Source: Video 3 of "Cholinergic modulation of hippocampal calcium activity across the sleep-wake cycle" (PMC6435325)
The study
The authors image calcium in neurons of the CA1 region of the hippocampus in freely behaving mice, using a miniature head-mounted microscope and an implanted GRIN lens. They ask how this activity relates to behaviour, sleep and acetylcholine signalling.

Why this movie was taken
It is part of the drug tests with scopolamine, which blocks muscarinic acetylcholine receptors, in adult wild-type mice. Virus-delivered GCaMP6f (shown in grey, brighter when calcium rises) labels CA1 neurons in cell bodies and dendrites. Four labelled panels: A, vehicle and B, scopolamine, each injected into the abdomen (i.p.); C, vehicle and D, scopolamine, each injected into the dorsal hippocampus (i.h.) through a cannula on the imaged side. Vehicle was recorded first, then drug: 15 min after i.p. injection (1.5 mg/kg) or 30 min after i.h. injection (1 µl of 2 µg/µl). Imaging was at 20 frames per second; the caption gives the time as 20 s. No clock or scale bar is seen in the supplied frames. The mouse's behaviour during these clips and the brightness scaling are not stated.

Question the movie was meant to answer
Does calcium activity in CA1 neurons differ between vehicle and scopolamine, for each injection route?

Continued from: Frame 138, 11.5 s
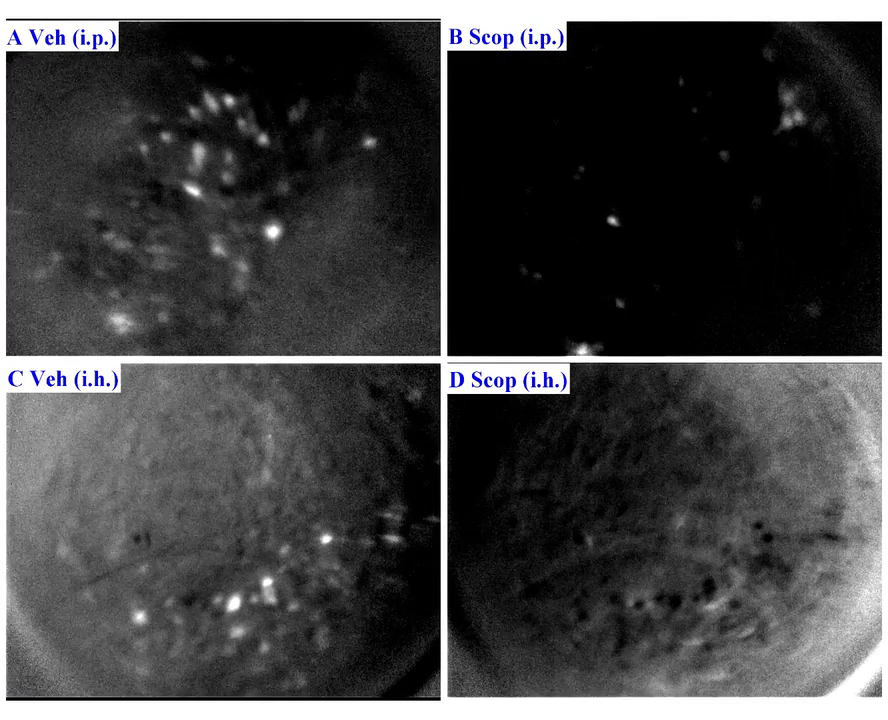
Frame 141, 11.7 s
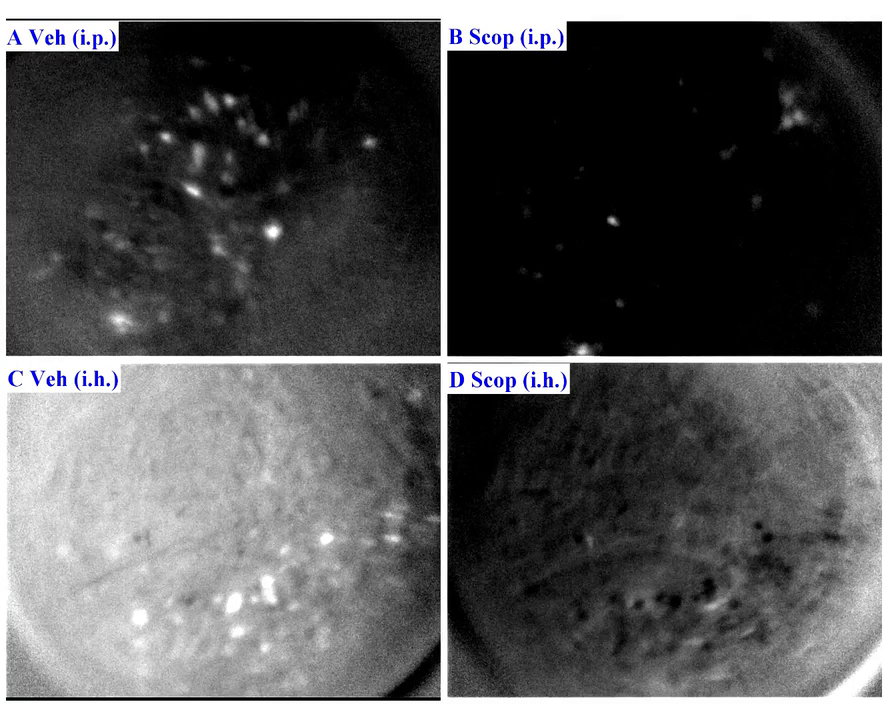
CA1 tissue under i.h. vehicle brightens almost everywhere between 11.5 and 11.7 s, but this is not a burst of many new somata. The rise adds a similar amount of light across the field, somewhat less toward the edges, and no crop of new cells comes with it. Fine structures stay sharp and in place, so a focus shift or sideways brain movement is unlikely. Calcium in neuropil and out-of-focus cells, driven by strong shared input, could raise diffuse light this fast, but a change in illumination or background remains possible, since the glow also reaches the lens rim and corners. The added light pushes the cluster and flank somata further into saturation, so their apparent growth cannot be read as fresh spikes. The two dark spots brighten only with the added light, without any sign that their neurons fired.

After i.p. scopolamine, a soma below the field-edge group gains calcium and its neighbour seems to as well, while the group itself keeps fading. Sparse firing thus continues after the population event. Under i.p. vehicle, the recent ensemble mostly holds its calcium.

After i.h. scopolamine, the dark spots persist and the compact body stays faint, with no clear new transient.

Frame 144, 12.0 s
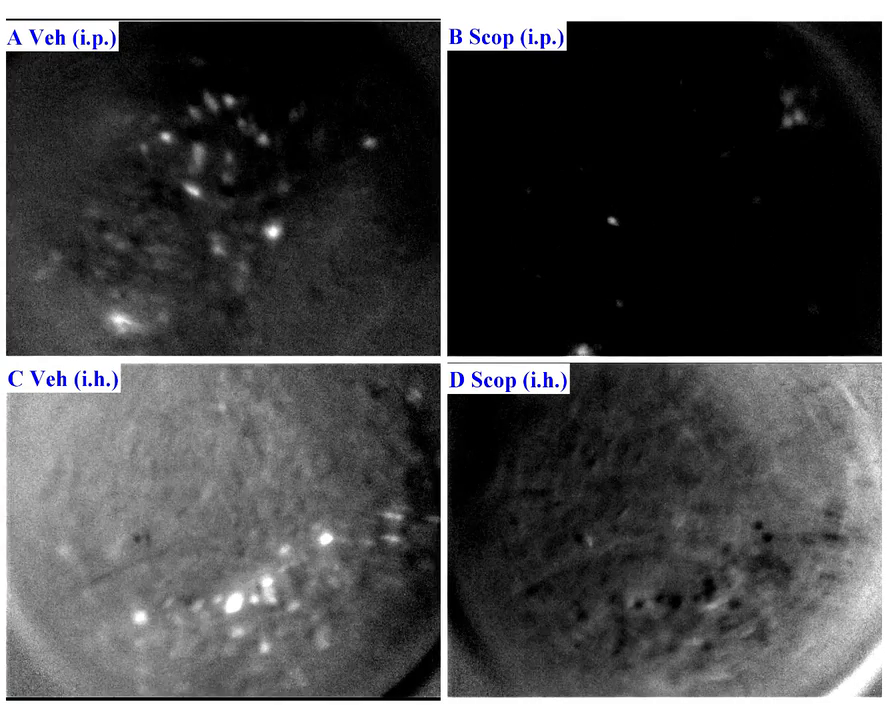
CA1 neurons under i.h. vehicle begin another small local burst in the mid-band patch, now visible as the widespread glow recedes. A small soma between the saturated core and the neighbouring pair brightens, faint somata on the core's other side emerge, and one below the cluster strengthens. These gains run against the falling background, so calcium entry from fresh spikes is the likely cause, probably through input shared by this patch. The soma just below the core dims, so recruitment is selective, though the background drop exaggerates its loss. More than half of the glow has gone within a quarter of a second. That suits a brief diffuse signal; with no sideways shift or blur, movement does not explain it, and neuropil calcium cannot be told from a background change.

Under i.p. vehicle, a low neuron's adjoining process strengthens while most somata hold or fade. After i.p. scopolamine, the scattered cells and field-edge group fade, partly with the background. Under i.h. scopolamine, no new transient appears and the dark spots persist.

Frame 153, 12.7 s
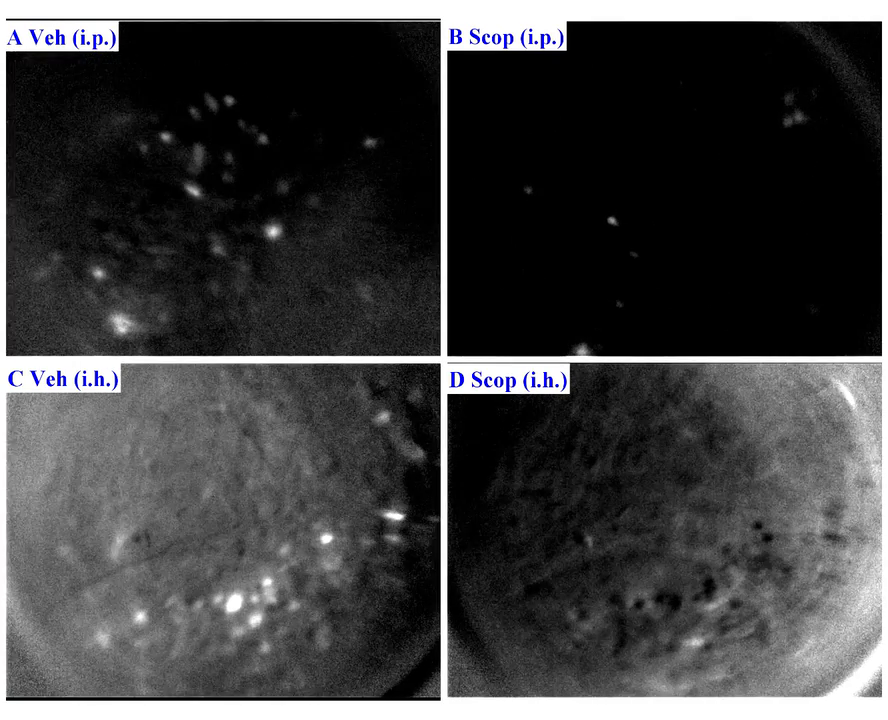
CA1 neurons under i.h. vehicle fire both singly and in a widening patch. By 12.2 s a soma-like body high in the field and a long thin process beside it gain calcium together, and both have largely faded by 12.7 s. This fits a short burst of spikes backpropagating into a dendrite, possibly in the curved-process neuron seen earlier, though the beaded signal could also be an axon. The mid-band burst gains a soma just below the saturated core by 12.5 s, while the elongated structure beside the two dark spots, an outlying low soma and field-edge cells also brighten. They rise as the background falls, which favours new calcium entry.

Under i.p. vehicle, a soma low in the field fires by 12.5 s as most others fade. After i.p. scopolamine, one soma rises by 12.2 s and another faintly by 12.7 s, so sparse firing continues.

After i.h. scopolamine, the patch below the band fires again at 12.5 s. It has lit up several times since 2.6 s, each time rising quickly and fading slowly, as one repeatedly active neuron or dendrite would. A streak near the rim also brightens, but could be an edge effect.

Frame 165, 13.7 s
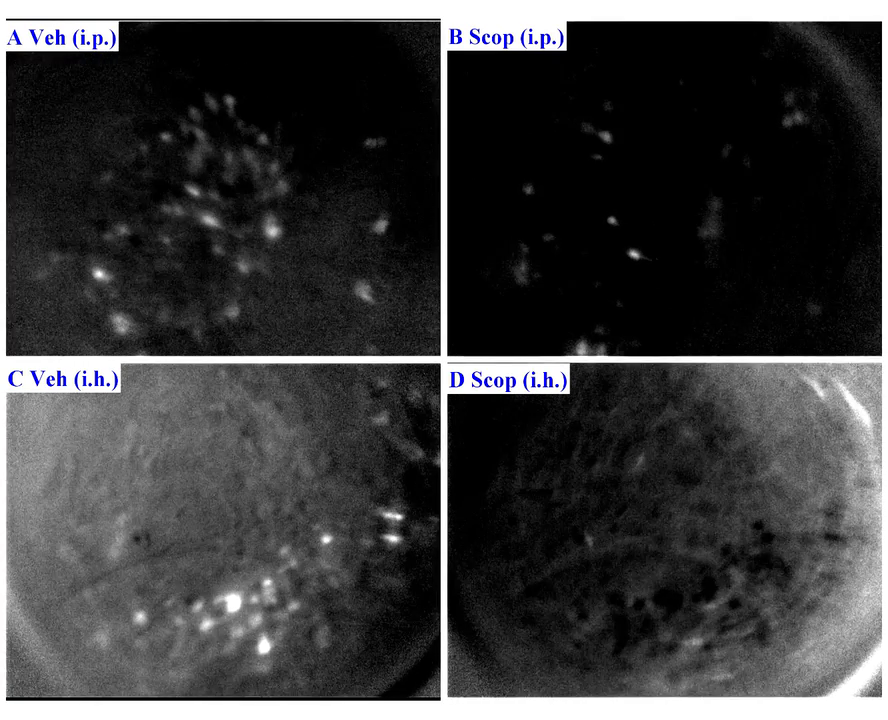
CA1 neurons under i.p. vehicle begin another population event. Two outlying somata gain calcium by about 13.0-13.2 s, cells along the cluster's lower flank follow, and by 13.7 s faint signal spreads through the upper cluster. Only a minority have risen strongly yet, so the build-up is gradual, as expected from converging shared input rather than a single volley.

After i.p. scopolamine, recruitment also returns. One soma fires from 13.0 s, with a thin process visible later, an upper group appears from 13.2 s, and more cells plus diffuse patches light up by 13.7 s. The patches are probably out-of-focus cells or dendrites. This second recruitment is smaller than the one near 7 s but strengthens the view that muscarinic block spares coordinated firing.

Under i.h. vehicle, a soma below the cluster reaches near saturation by 13.2 s, and a field-edge neighbour and a flank soma also rise as others fade.

After i.h. scopolamine, a streak above the band flashes at 13.2 s and is fading at 13.7 s. It rises sharply from nothing and decays against a steady local background, so it is probably a dendrite or an elongated cell firing briefly. The dark spots enlarge as the background falls toward the display floor, so their growth need not mean less firing.

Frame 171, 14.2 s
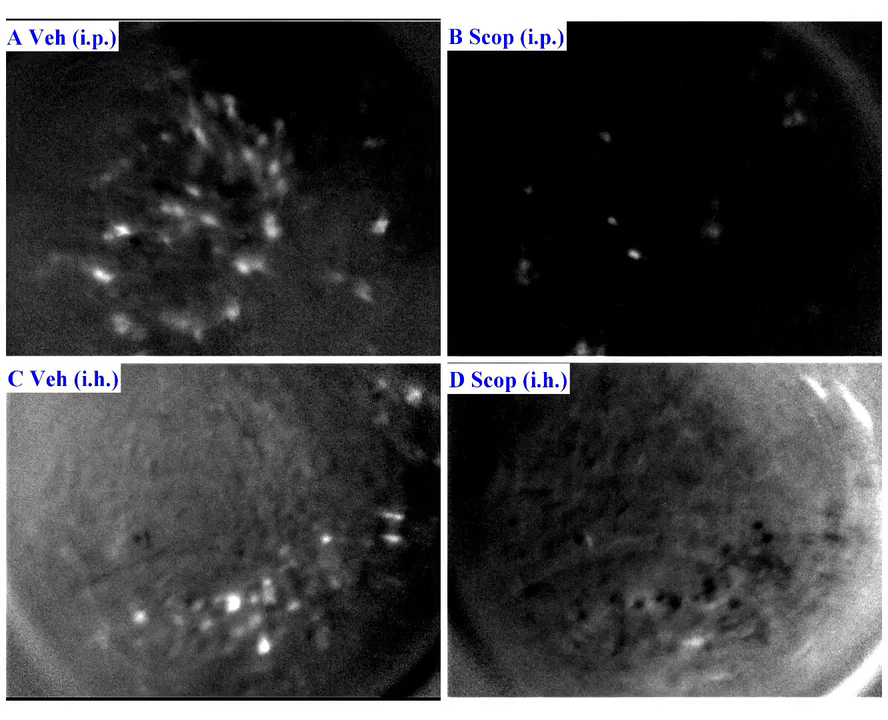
CA1 neurons under i.p. vehicle join the population event fastest now, with its membership still changing. Somata on the cluster's outer flank and below it gain calcium by 14.0-14.2 s, a low group emerges, and elongated signals strengthen along the upper edge, probably dendrites or overlapping cells. Meanwhile an outlying soma fades, so input seems to be reaching new cells as earlier ones clear calcium.

After i.p. scopolamine, the second recruitment is already ending. Its upper group fades, the diffuse patch shrinks, and the thin process is lost while its soma stays bright, again fitting faster clearance in fine processes.

Under i.h. vehicle, a soma high at the field edge fires by 14.0 s and strengthens by 14.2 s, while much of the mid-band dims, partly with the background.

After i.h. scopolamine, the patch below the band fires again by 14.0-14.2 s. The dark spots shrink within 0.5 s as their surroundings lighten, but they keep their contrast with those surroundings, so the background has risen and their own calcium has not visibly recovered.

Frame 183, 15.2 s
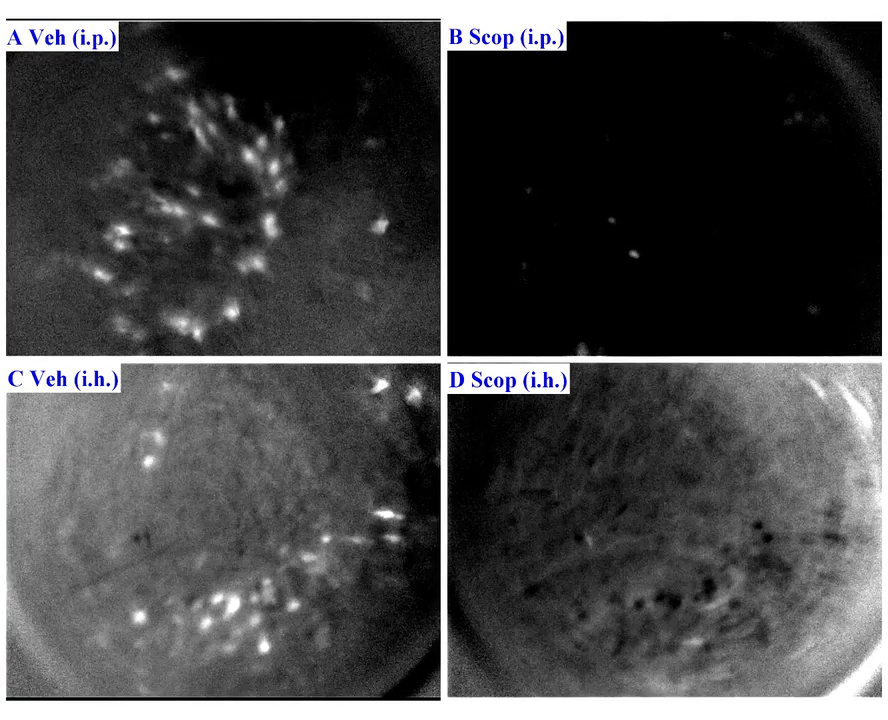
CA1 neurons under i.h. vehicle fire at several separate sites. A soma at the upper field edge rises steeply by 14.5 s and stays bright, a short process-like signal links the field-edge cells to the band by 14.7 s, and a body just above the band flashes at the same moment. High in the field, a pair of bodies emerges by 15.0 s, and one jumps in brightness by 15.2 s, as expected for a fresh burst of spikes. Several mid-band somata join around the core, so shared input probably recruits this patch again, although rising background exaggerates the gain.

Under i.p. vehicle, the population event completes its recruitment and becomes a plateau: upper-cluster and low somata strengthen by 14.7 s and largely hold, while a body beside a flank soma joins by 15.0 s. Continued spiking probably offsets calcium clearance.

After i.p. scopolamine, recruitment drains to two lasting somata, with one faint newcomer.

After i.h. scopolamine, the patch below the band fades gradually, supporting a brief calcium transient. A curved streak beside the darkest spots brightens by 15.2 s, perhaps a dendrite, but no crisp soma fires.

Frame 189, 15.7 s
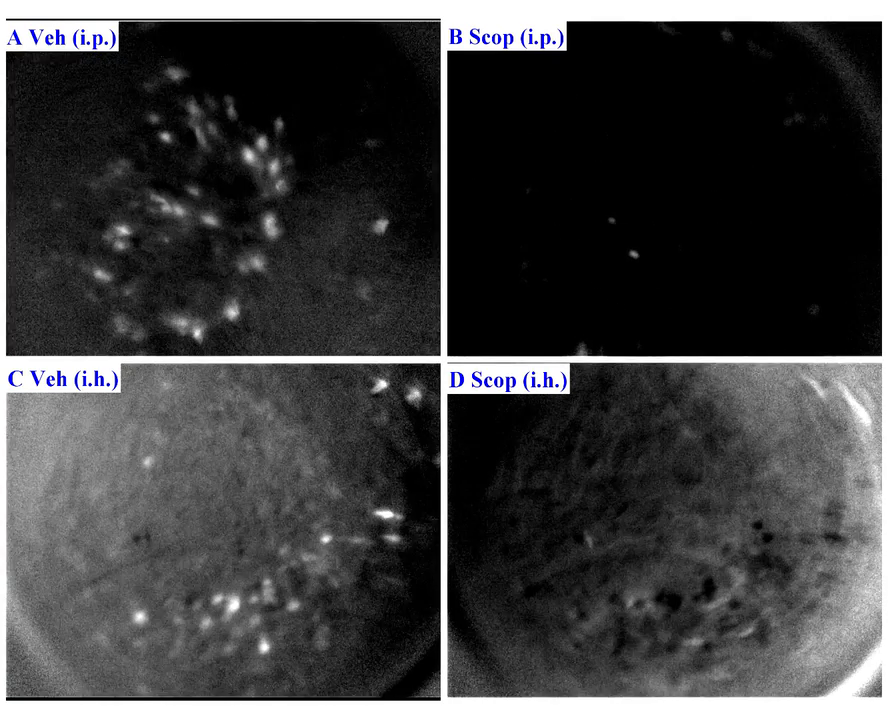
CA1 neurons under i.p. vehicle are coming off their plateau, with calcium clearance now outpacing new spiking in most cells. One soma below the cluster's upper edge still fires, absent at 15.2 s and distinct by 15.5 s. It stays bright as the background drops, so fresh calcium entry is likely; that drop exaggerates its neighbours' fading.

Under i.h. vehicle, the pair high in the field behaves like a short burst: the upper body is almost gone by 15.5 s and its partner is much dimmer by 15.7 s. Many mid-band somata also decay, while field-edge cells and the soma below the cluster stay bright, perhaps through continued spikes or saturation.

After i.p. scopolamine, the two lasting somata hold their calcium and the faint newcomer fades, so this is another quiet spell.

After i.h. scopolamine, small light patches appear by 15.7 s beside the darkest spots, where one dark spot had been. This could be a normally quiet neuron or its neighbour gaining calcium, but it needs to persist.

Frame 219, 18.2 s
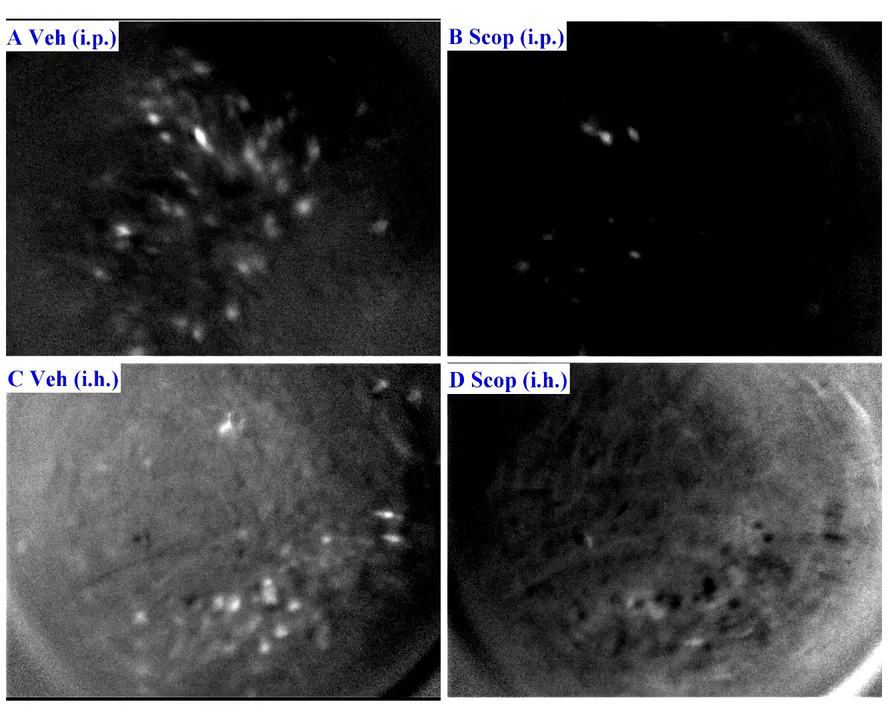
CA1 neurons under i.p. scopolamine fire in two successive groups, ending the quiet spell. Between 16.2 and 16.7 s about ten sites gain calcium, from somata low in the field to others near its edges, and one lasting soma fires again with an adjoining extension, probably a proximal dendrite or close neighbour. As these fade, three somata higher in the field rise steeply by 17.7 s and stay bright. Different inputs probably recruit each group, so muscarinic block still leaves activity able to change hands.

Under i.p. vehicle, the plateau decays until about 17.4 s, then upper-cluster somata and elongated processes brighten by 17.7 s, one reaching near saturation by 18.2 s.

Under i.h. vehicle, a flank soma peaks near 16.0-16.2 s and fades, a process-like streak flashes at 16.7-17.1 s, and a soma with short branches high in the field rises from 17.7 to 18.2 s, probably a burst reaching its proximal dendrites.

After i.h. scopolamine, the patch below the band fires at 16.2 s and then fades slowly. Light patches beside the darkest spots also rise at 16.0-16.2 s, and at 18.0 s the diffuse patch beside the two upper dark spots relights. All gain against their surroundings, so weak local activity persists while the dark spots stay dark.

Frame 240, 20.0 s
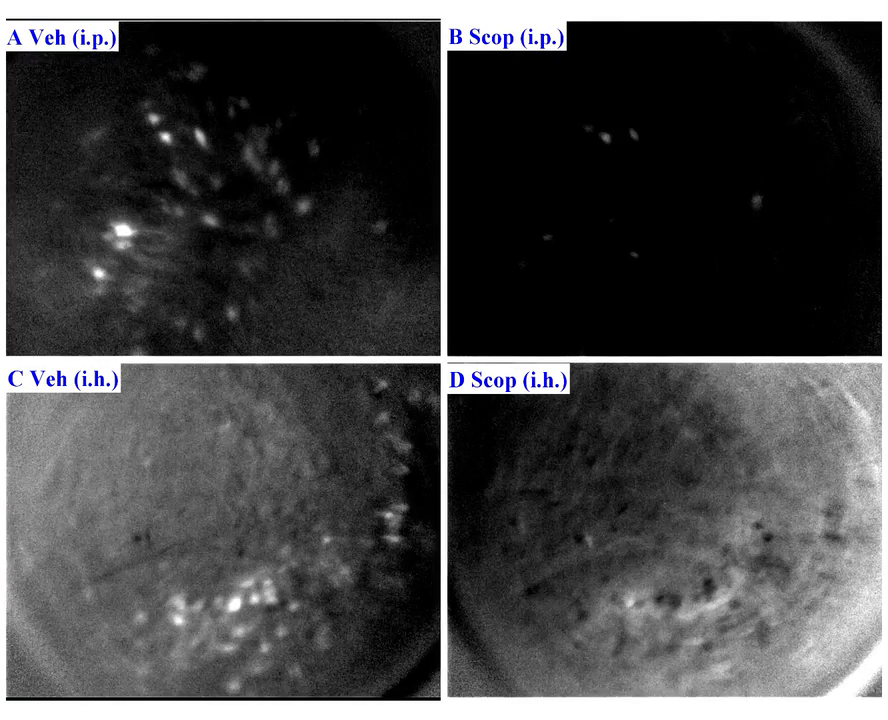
CA1 neurons under i.h. vehicle mount another broad mid-band burst. Low-band somata gain calcium by 18.7 s, and by 19.0 s a pair flanking the core and several cells below join, as expected from shared input. As the branched soma higher up fades, a long process below it flashes at 19.0 s and is gone by 19.7 s, probably a spike-invaded dendrite.

Under i.p. vehicle, one flank soma reaches saturation by 18.7 s with fine processes beside it, and a lower soma follows by 20.0 s while most others decay. After i.p. scopolamine the recent trio fades, but a previously quiet, isolated soma rises by 18.5 s.

After i.h. scopolamine, the diffuse patch beside the two upper dark spots peaks again near 19.0 s and then clears. By 20.0 s a streak and light patches around the darkest spots brighten beyond the rising background, probably dendrites or out-of-focus cells, and the dark spots themselves do not recover.

Across the clip, activity after scopolamine looks sparser but not absent. I.p. drug spares population events. After i.h. drug the band active under vehicle stays dark, while soma-sized bodies above it, short streaks and a few patches still fire briefly. Unknown behaviour and display scaling still limit that comparison.

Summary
CA1 pyramidal cells, probably most of the labelled neurons, turn CA3 and entorhinal input into spikes. GCaMP6f reports the calcium that follows, while acetylcholine, acting on M1 receptors, depolarises these cells and makes them fire more readily (other work, PMC4677984). Under i.p. vehicle, many cells fired throughout, with wider recruitment at 0.6-1.1, 10.0-10.5 and 13.0-14.7 s and changing membership between them. Under i.h. vehicle, neurons in a mid-band patch fired repeated local bursts (1.8, 5.4, 9.2, 12.0-12.5 and 19.0 s), while other cells and probable dendrites flashed singly. A diffuse brightening at 11.7 s involved no crop of new somata, movement or blur; neuropil calcium or background could explain it. After i.p. scopolamine, quiet spells with few active somata were broken by recruitment at 0.8-1.1, 6.4-7.6, 13.2-13.7 and 16.2-17.7 s, the second being the largest. After i.h. scopolamine, dark, soma-sized spots persisted, but two soma-sized bodies above the band fired briefly (7.9 and 10.2 s), a streak flashed (13.2 s), a diffuse patch rose twice (2.3-4.1 s) and again near 18-19 s, and one patch below the band fired repeatedly. Most group events built up over half a second or more, so staggered shared glutamatergic input is likelier than single volleys, and muscarinic tone probably helps decide how many cells respond.

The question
Partly. CA1 activity looks sparser after scopolamine by both routes. After i.p. injection, fewer sites stand out than under vehicle in almost nine of every ten images (medians about 8 and 28 at the same display threshold), although the 7.1-9.2 s event exceeds vehicle and shows that many cells can still fire. After i.h. injection the contrast is stronger: most bright vehicle somata match dark spots in the same field, and few other sites fire. That suggests a block centred on the hippocampus is enough. In other imaging work scopolamine also lowered, without abolishing, the number of CA1 neurons detected and their firing rate, to about 84% of baseline (PMC8017225). These are single 20 s clips with unknown behaviour, scaling and baseline, and drug always followed vehicle, so neither the size of the reduction nor its cause is settled.

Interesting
1. Recruitment survives i.p. scopolamine (6.4-7.6, 13.7 and 16.2 s). In other work cholinergic activation suppresses sharp-wave ripples through muscarinic receptors (PMC8064750), so block might reduce ongoing firing yet permit grouped events. Grouping is fairly certain, but the build-up is slow for one ripple and its source is a guess. Record local field potentials alongside calcium and score behaviour.

2. Dark spots under i.h. scopolamine (0.0, 13.7 s) lie on about four-fifths of the somata active under vehicle. The match is highly certain, and suggests a reference shared by both recordings, against which these neurons are less active. A drug effect is less certain, because vehicle shows a few dark spots too. Compare raw fluorescence using separate baselines, with washout.

3. Under i.h. scopolamine the soma-sized bodies that fire (7.9, 10.2 s) occupy places with no bright cell in the vehicle clip. Block may shift which neurons fire as well as how many, or the clips may simply be too short to catch every cell. Confidence is low to moderate. Register cells across longer sessions and test whether overlap falls below that between two vehicle sessions.

